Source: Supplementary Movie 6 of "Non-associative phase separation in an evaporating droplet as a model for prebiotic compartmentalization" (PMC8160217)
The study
The authors let small water droplets containing two neutral polymers, polyethylene glycol (PEG) and dextran, dry on clean glass. They film what happens inside and test how nucleic acids and RNA reactions behave there, as a model for chemistry on the early Earth. There are no cells.

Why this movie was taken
It follows an RNA-cutting reaction in a drying droplet. A 5 µl droplet is placed on glass; the polymer stock is 11 wt% PEG and 2 wt% dextran, mixed in one phase at the start. It also holds hammerhead ribozyme (a catalytic RNA) and its short RNA substrate. The substrate carries a FAM dye and a TAMRA quencher; cutting separates them, so green fluorescence rises. Local brightness also depends on how much dye is present. No separate polymer dye is listed for this experiment. Left: bright field. Right: green fluorescence, labelled "Cleavage of hammerhead ribozyme". The printed clock runs from 00:00 to about 19:56, read as minutes:seconds. Scale bar 1 mm.

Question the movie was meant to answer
How do the droplet's appearance and the green signal change, in space and time, as the droplet dries?

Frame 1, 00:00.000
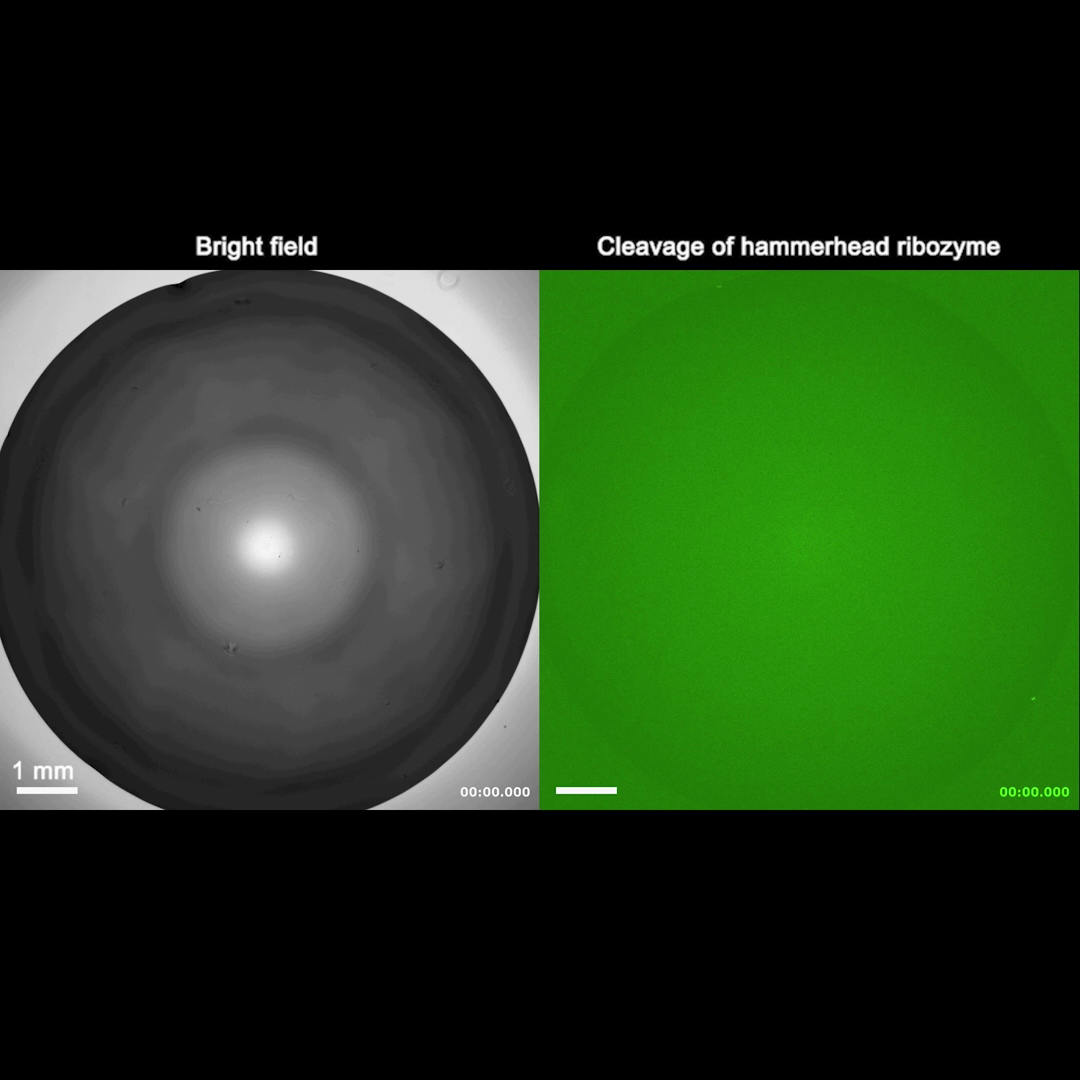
The system is a drying, cell-free droplet in which the state of the polymers may control how well an RNA enzyme works. The hammerhead ribozyme base-pairs with its short substrate and, usually helped by Mg2+, cuts one specific bond in it. Cutting lets the FAM end separate from its TAMRA quencher, so fluorescence reports product, weighted by how much dye is present locally. When dilute, the two RNAs meet slowly. As water leaves, every solute becomes more concentrated, and PEG and dextran should cross the threshold at which they demix. In other PEG/dextran systems, RNA tends to favour the dextran-rich phase, so demixing could gather ribozyme and substrate together. Evaporation from a pinned droplet is typically fastest at its thin edge, so demixing would probably begin there.

For now the polymers look like one mixed phase: the droplet, spread to about 9 mm across, has a smooth interior with no visible dextran-rich droplets or internal boundary. Its bright centre and dark surround probably come from light bending through the curved liquid. FAM fluorescence is nearly even and barely differs from the bare glass outside, consistent with mostly uncut, quenched substrate that is still dilute, although a little early cleavage could be hidden in that background.

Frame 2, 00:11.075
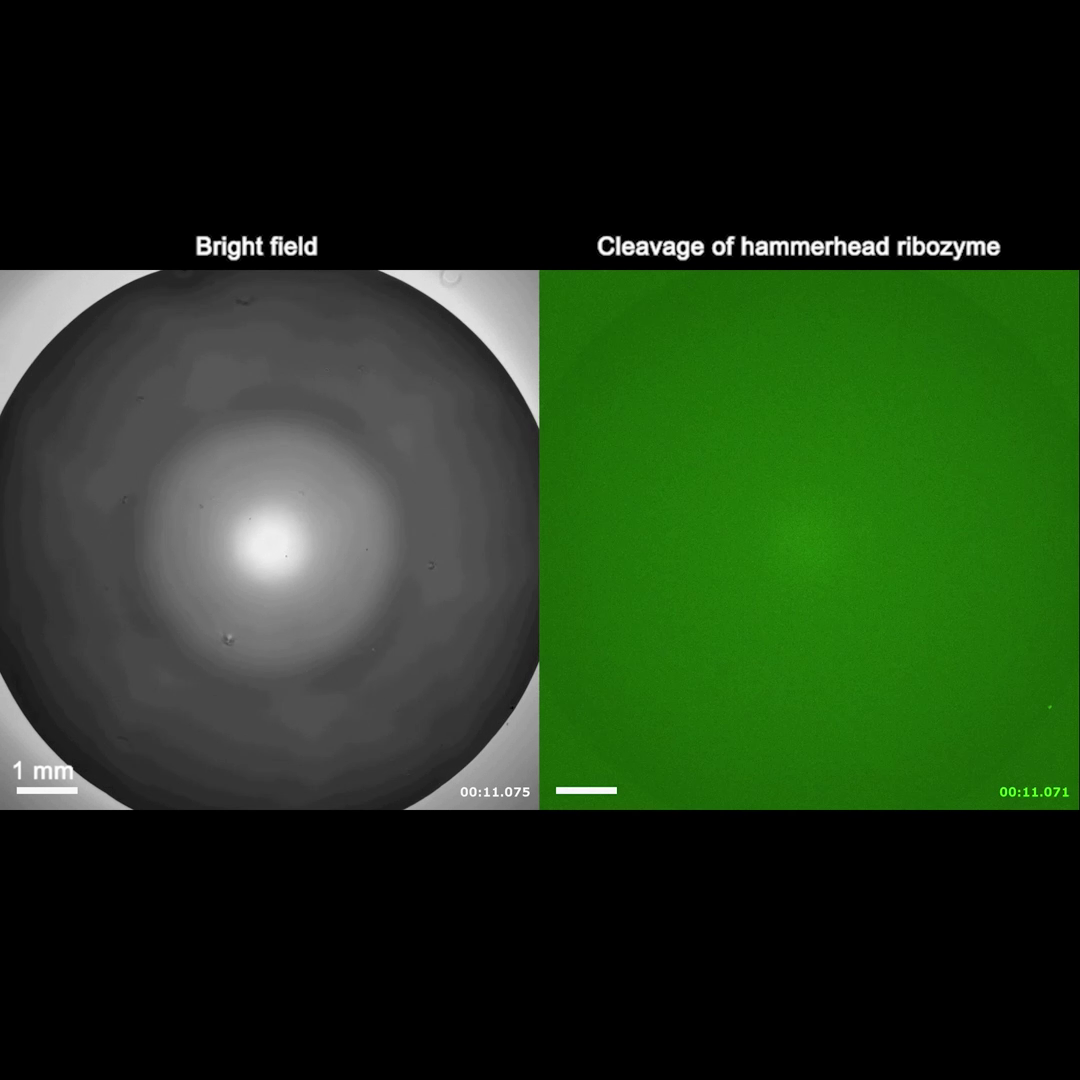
The droplet is still wetting the glass, not yet visibly concentrating its contents. Its edge has advanced outward by roughly 0.2–0.3 mm in 11 s, carrying a fluorescent speck with it, so my earlier picture of edge-led drying in a pinned droplet does not apply yet. Capillary forces are probably flattening the cap, and the widening bright centre fits a shallower lens. This would enlarge the evaporating surface and thin the rim. Several specks inside shift slightly inward, which could mean internal recirculation or just less refraction through the flatter cap; there is no clear outward, coffee-ring flow.

PEG and dextran still look fully mixed, with no droplets or inner boundary. FAM gives no evidence of cleavage: its signal drops by about 15% everywhere, including over bare glass, so the loss reflects background. The faint central glow left behind lies where the liquid is thickest and need not mean more product.

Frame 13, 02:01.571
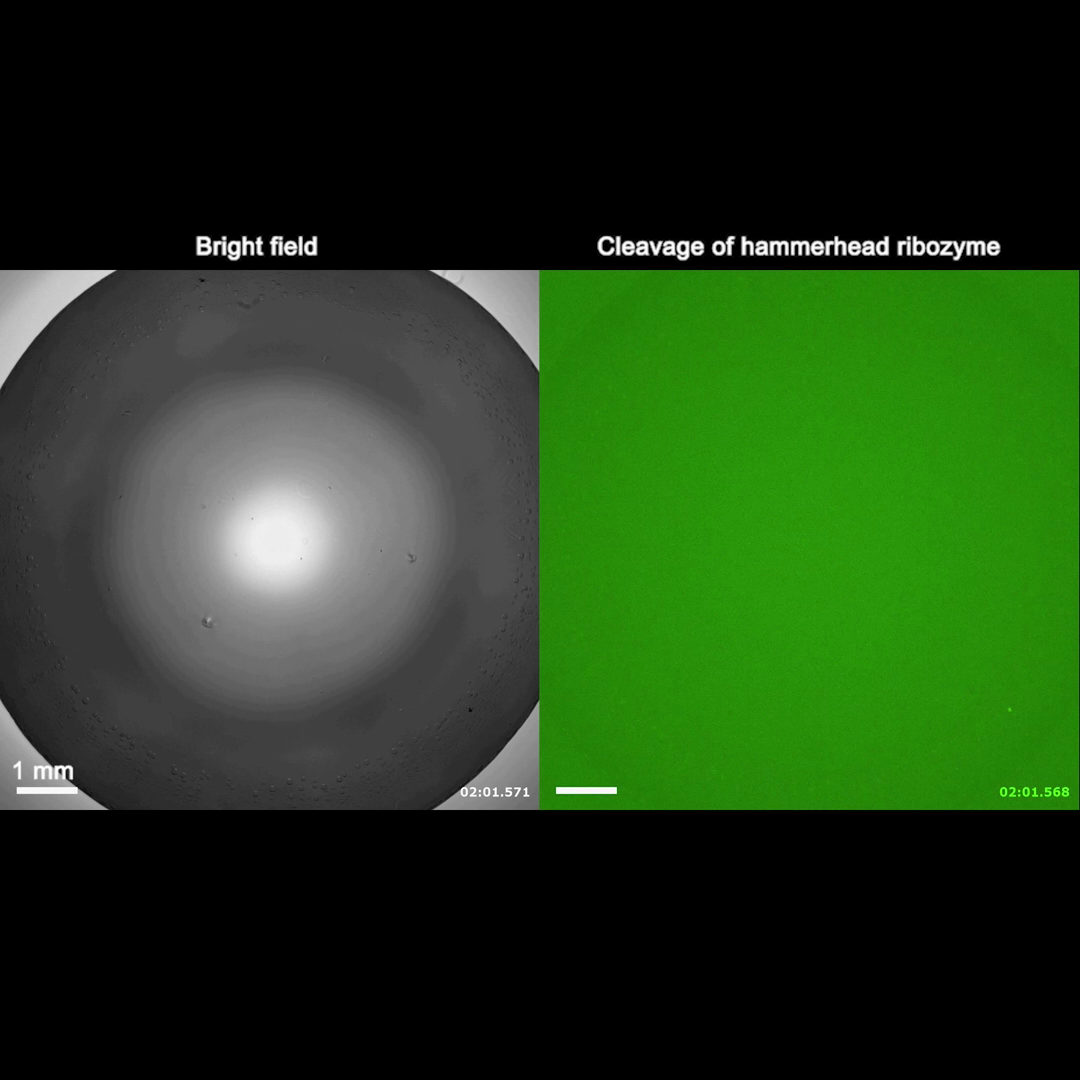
PEG and dextran have begun to demix at the droplet's rim. From about 30 s, while the edge is still creeping outward, tiny droplets appear just inside it, and by 2 min they have grown and multiplied into a band around much of the perimeter, while the centre still looks mixed. The contact line has almost stopped by about 70 s, at 10.4 mm across, so edge-led drying now fits: the thin rim loses water fastest and crosses the demixing threshold first, even before the edge is fully pinned. The droplets are probably dextran-rich, since dextran is the minor polymer, but nothing here labels either phase.

The fluorescent speck near the rim is pushed outward until about 20 s, then drifts steadily inward by about 0.6 mm, opposite to coffee-ring transport. In drying PEG droplets, PEG left behind at the edge lowers surface tension there and drives an inward Marangoni flow after a short outward phase [PMC5428518]. A similar flow, or one driven by density, could carry new droplets toward the centre.

Cleavage remains unproven. FAM brightness ends higher, but it flickers, rises over bare glass too, and shows no clear enrichment in the rim droplets, so any RNA gathered there is not yet detectable.

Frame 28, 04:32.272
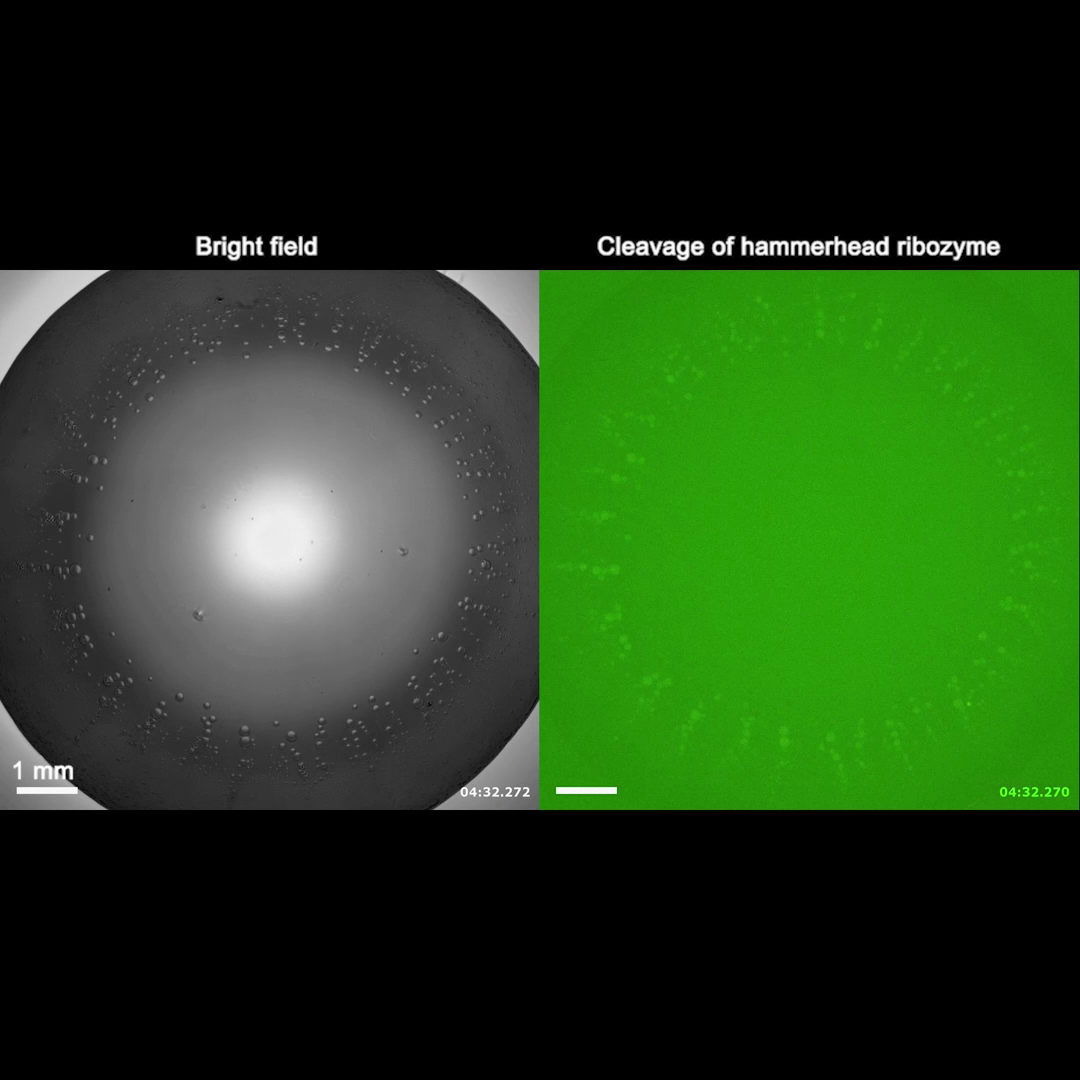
The demixed droplets are now gathering FAM-labelled RNA, the first local fluorescence gain that stands out from the flickering background. Faint bright spots appear at about 3 min and are distinct by 4.5 min, matching the bright-field droplets. This fits RNA partitioning into dextran-rich droplets and supports their tentative identity; in mixed PEG/dextran systems, a short labelled RNA is enriched about eightfold in the dextran-rich phase [PMC4141154]. Crowding ribozyme with substrate could speed cutting, but incompletely quenched, uncut substrate would also brighten as it accumulates, so the signal does not yet separate cleavage from enrichment.

The droplets have also grown and travelled roughly 0.7 mm inward, forming radial rows with many of the largest, up to about 0.15 mm, near the inner ends. The fluorescent speck moves inward by a similar distance, so the liquid is probably carrying them. A PEG-driven Marangoni circulation would run inward near the free surface and outward along the glass, whereas dense dextran-rich droplets should sink, so which layer carries them is unclear. Growth probably combines polymer uptake and coalescence. The centre still looks mixed: either it remains below the demixing threshold or its droplets are too small to see.

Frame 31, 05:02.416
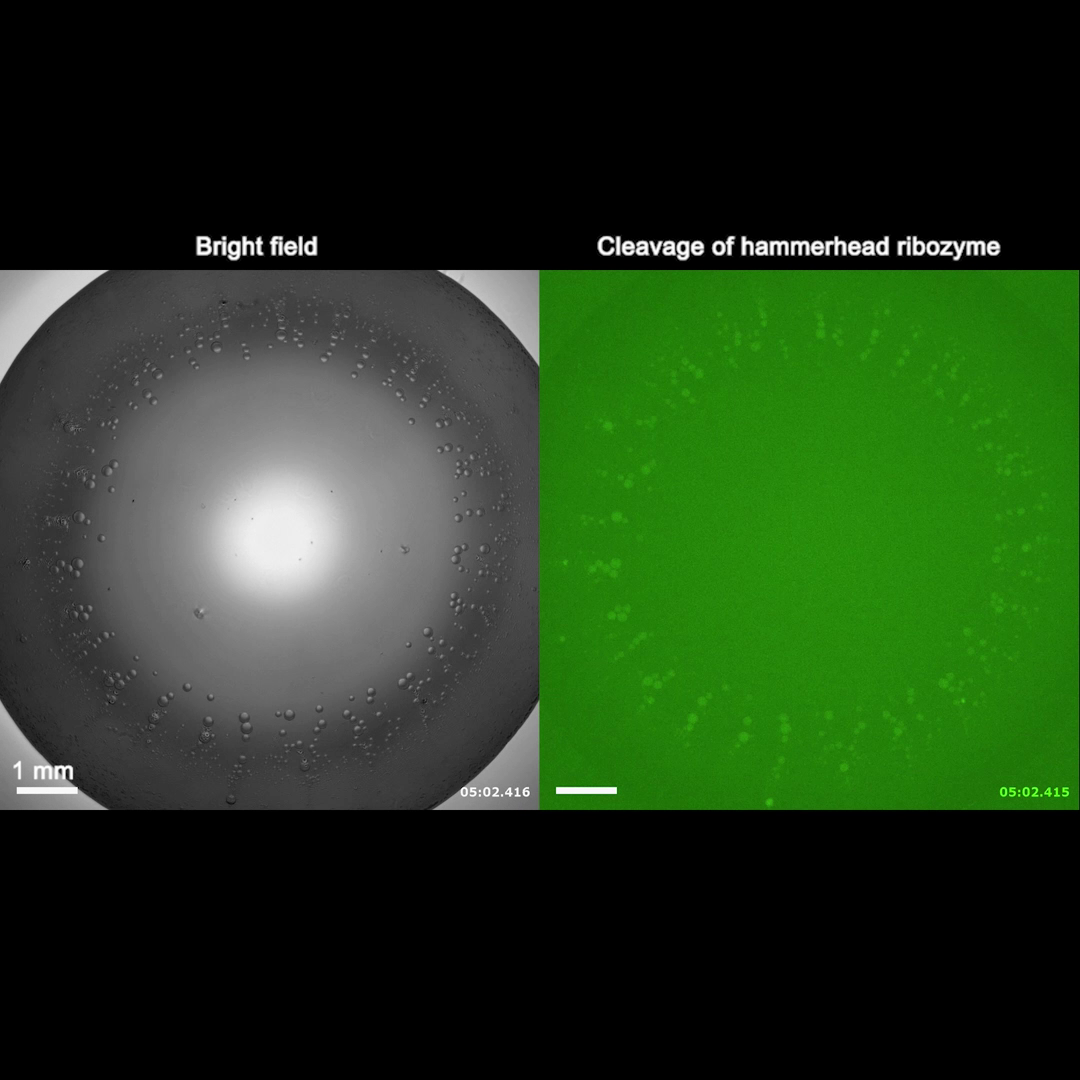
The dextran-rich droplets are still coarsening and gathering FAM-labelled RNA as they move toward the centre. At many sites around the ring, their fluorescence stands out more clearly although the overall signal falls, over bare glass too. The better contrast therefore partly reflects a dimmer background; together with the droplets' growth it fits continued RNA uptake, but still cannot distinguish cleaved product from concentrated, incompletely quenched substrate.

The inner droplets advance about 0.2–0.25 mm in 30 s, slightly faster than before. Several sit as touching pairs or chains, positioned to merge, so coalescence probably adds to growth. The fluorescent speck now moves only about 0.1 mm, so uniform carriage by the liquid is too simple: droplets and speck may lie at different heights in a circulation, or the speck may drag on the glass.

Near the contact line, a few isolated droplets now fluoresce, suggesting that the thin rim continues to supply demixed material. The centre remains visibly unmixed by droplets.

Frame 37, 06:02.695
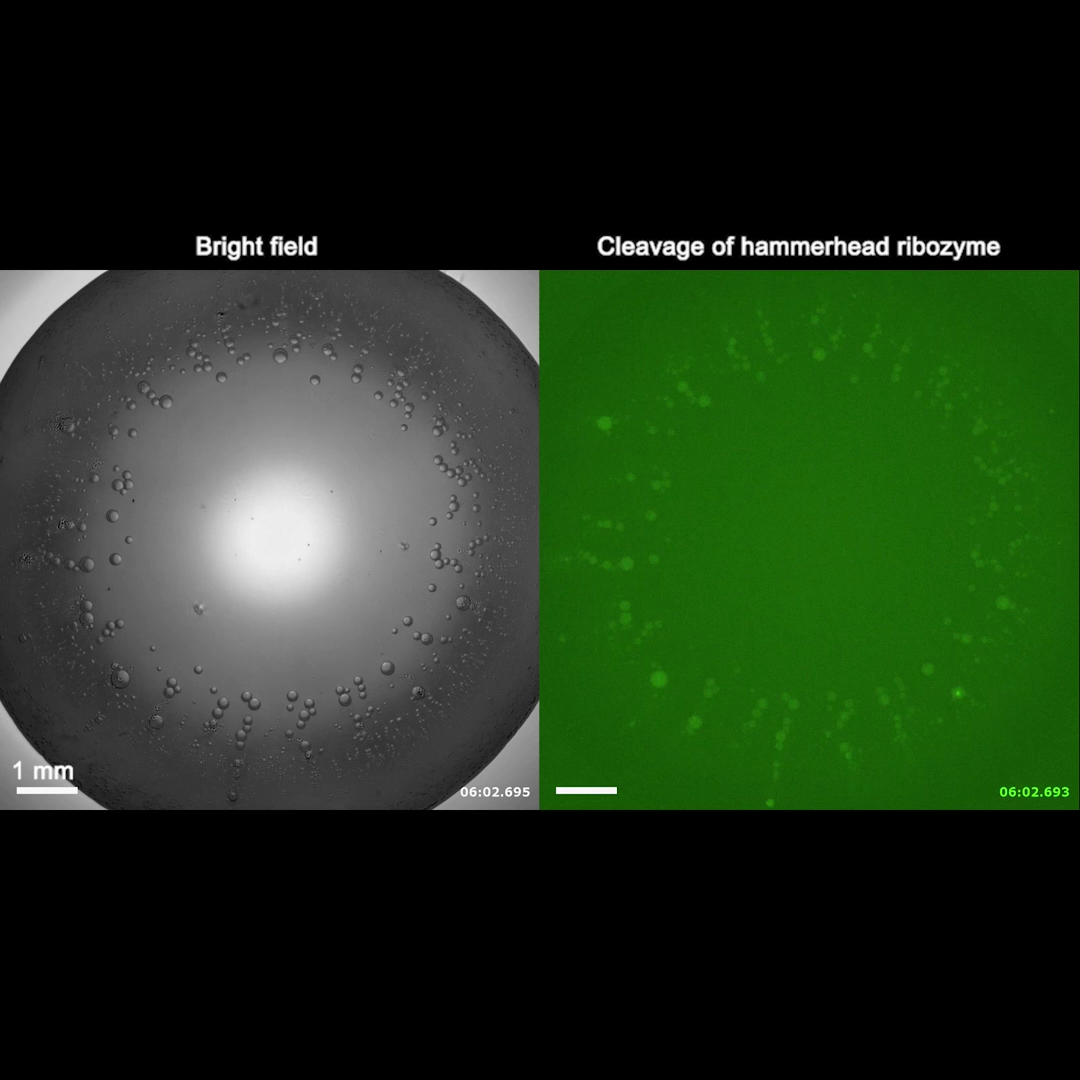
Coalescence now probably dominates coarsening of the dextran-rich droplets. The biggest reach about 0.3 mm, roughly twice their earlier maximum, where clusters stood a minute before. These large droplets are among the strongest FAM sources. Five microlitres spread over 10.5 mm averages only about 0.06 mm deep, so droplets this wide are probably already flattened and gain little extra light path as they widen. Blur that dims small droplets, or more dye per volume, could explain the difference; cutting need not.

The inner front advances another 0.3–0.5 mm, about its earlier pace, but the largest droplets no longer lead it. Several lag behind, and one barely moves, so some have probably wetted the glass and become pinned, capturing smaller droplets carried past. The fluorescent speck also crawls, only about 0.15 mm, while specks in the centre hardly shift, so transport is uneven and may weaken inward.

Fine droplets still fill the outer band, consistent with continued demixing there; the centre remains clear. FAM background drops abruptly near the end, even over bare glass, so it says nothing about RNA loss; cleavage remains unresolved.

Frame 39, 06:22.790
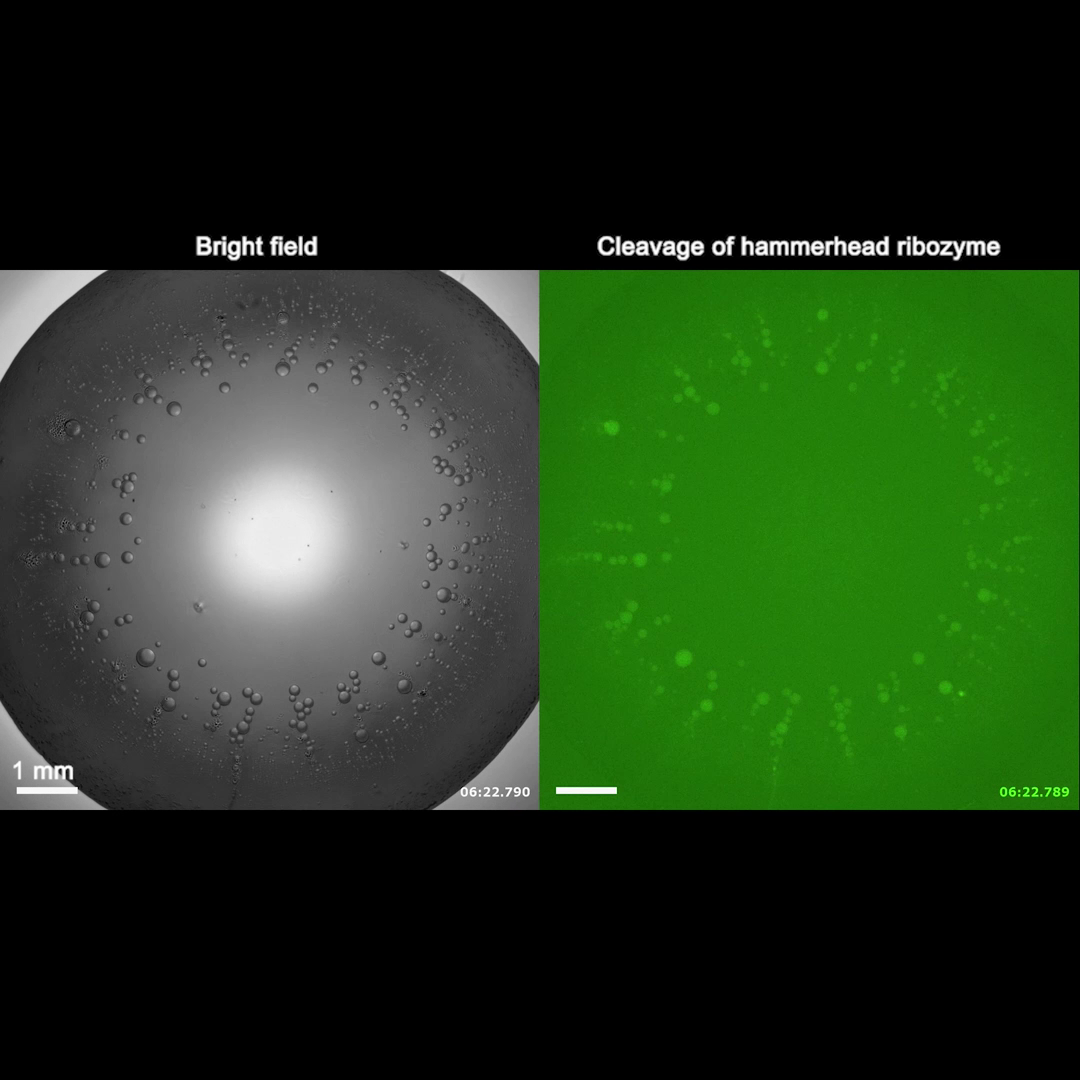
Some large dextran-rich droplets have come loose and are now moving inward fastest, so I correct my last note: pinning to the glass is temporary for at least some of them. One of the largest, lagging a minute ago, travels about 0.5 mm in 20 s, against roughly 0.15–0.2 mm for smaller droplets at the inner front. Another slides off the fluorescent speck it had surrounded, moving about 0.25 mm while the speck hardly shifts. The speck is therefore probably stuck, no longer tracing flow. Growth by coalescence may help droplets break free, as a taller droplet feels more push from the liquid relative to its hold on the glass. Fine granular patches where some sat may be residue left as they detached. One large droplet still creeps.

The centre remains free of droplets. FAM rises abruptly near the end, but over bare glass too, so the jump is background; RNA stays visibly enriched in the moving droplets, with cleavage still unproven.

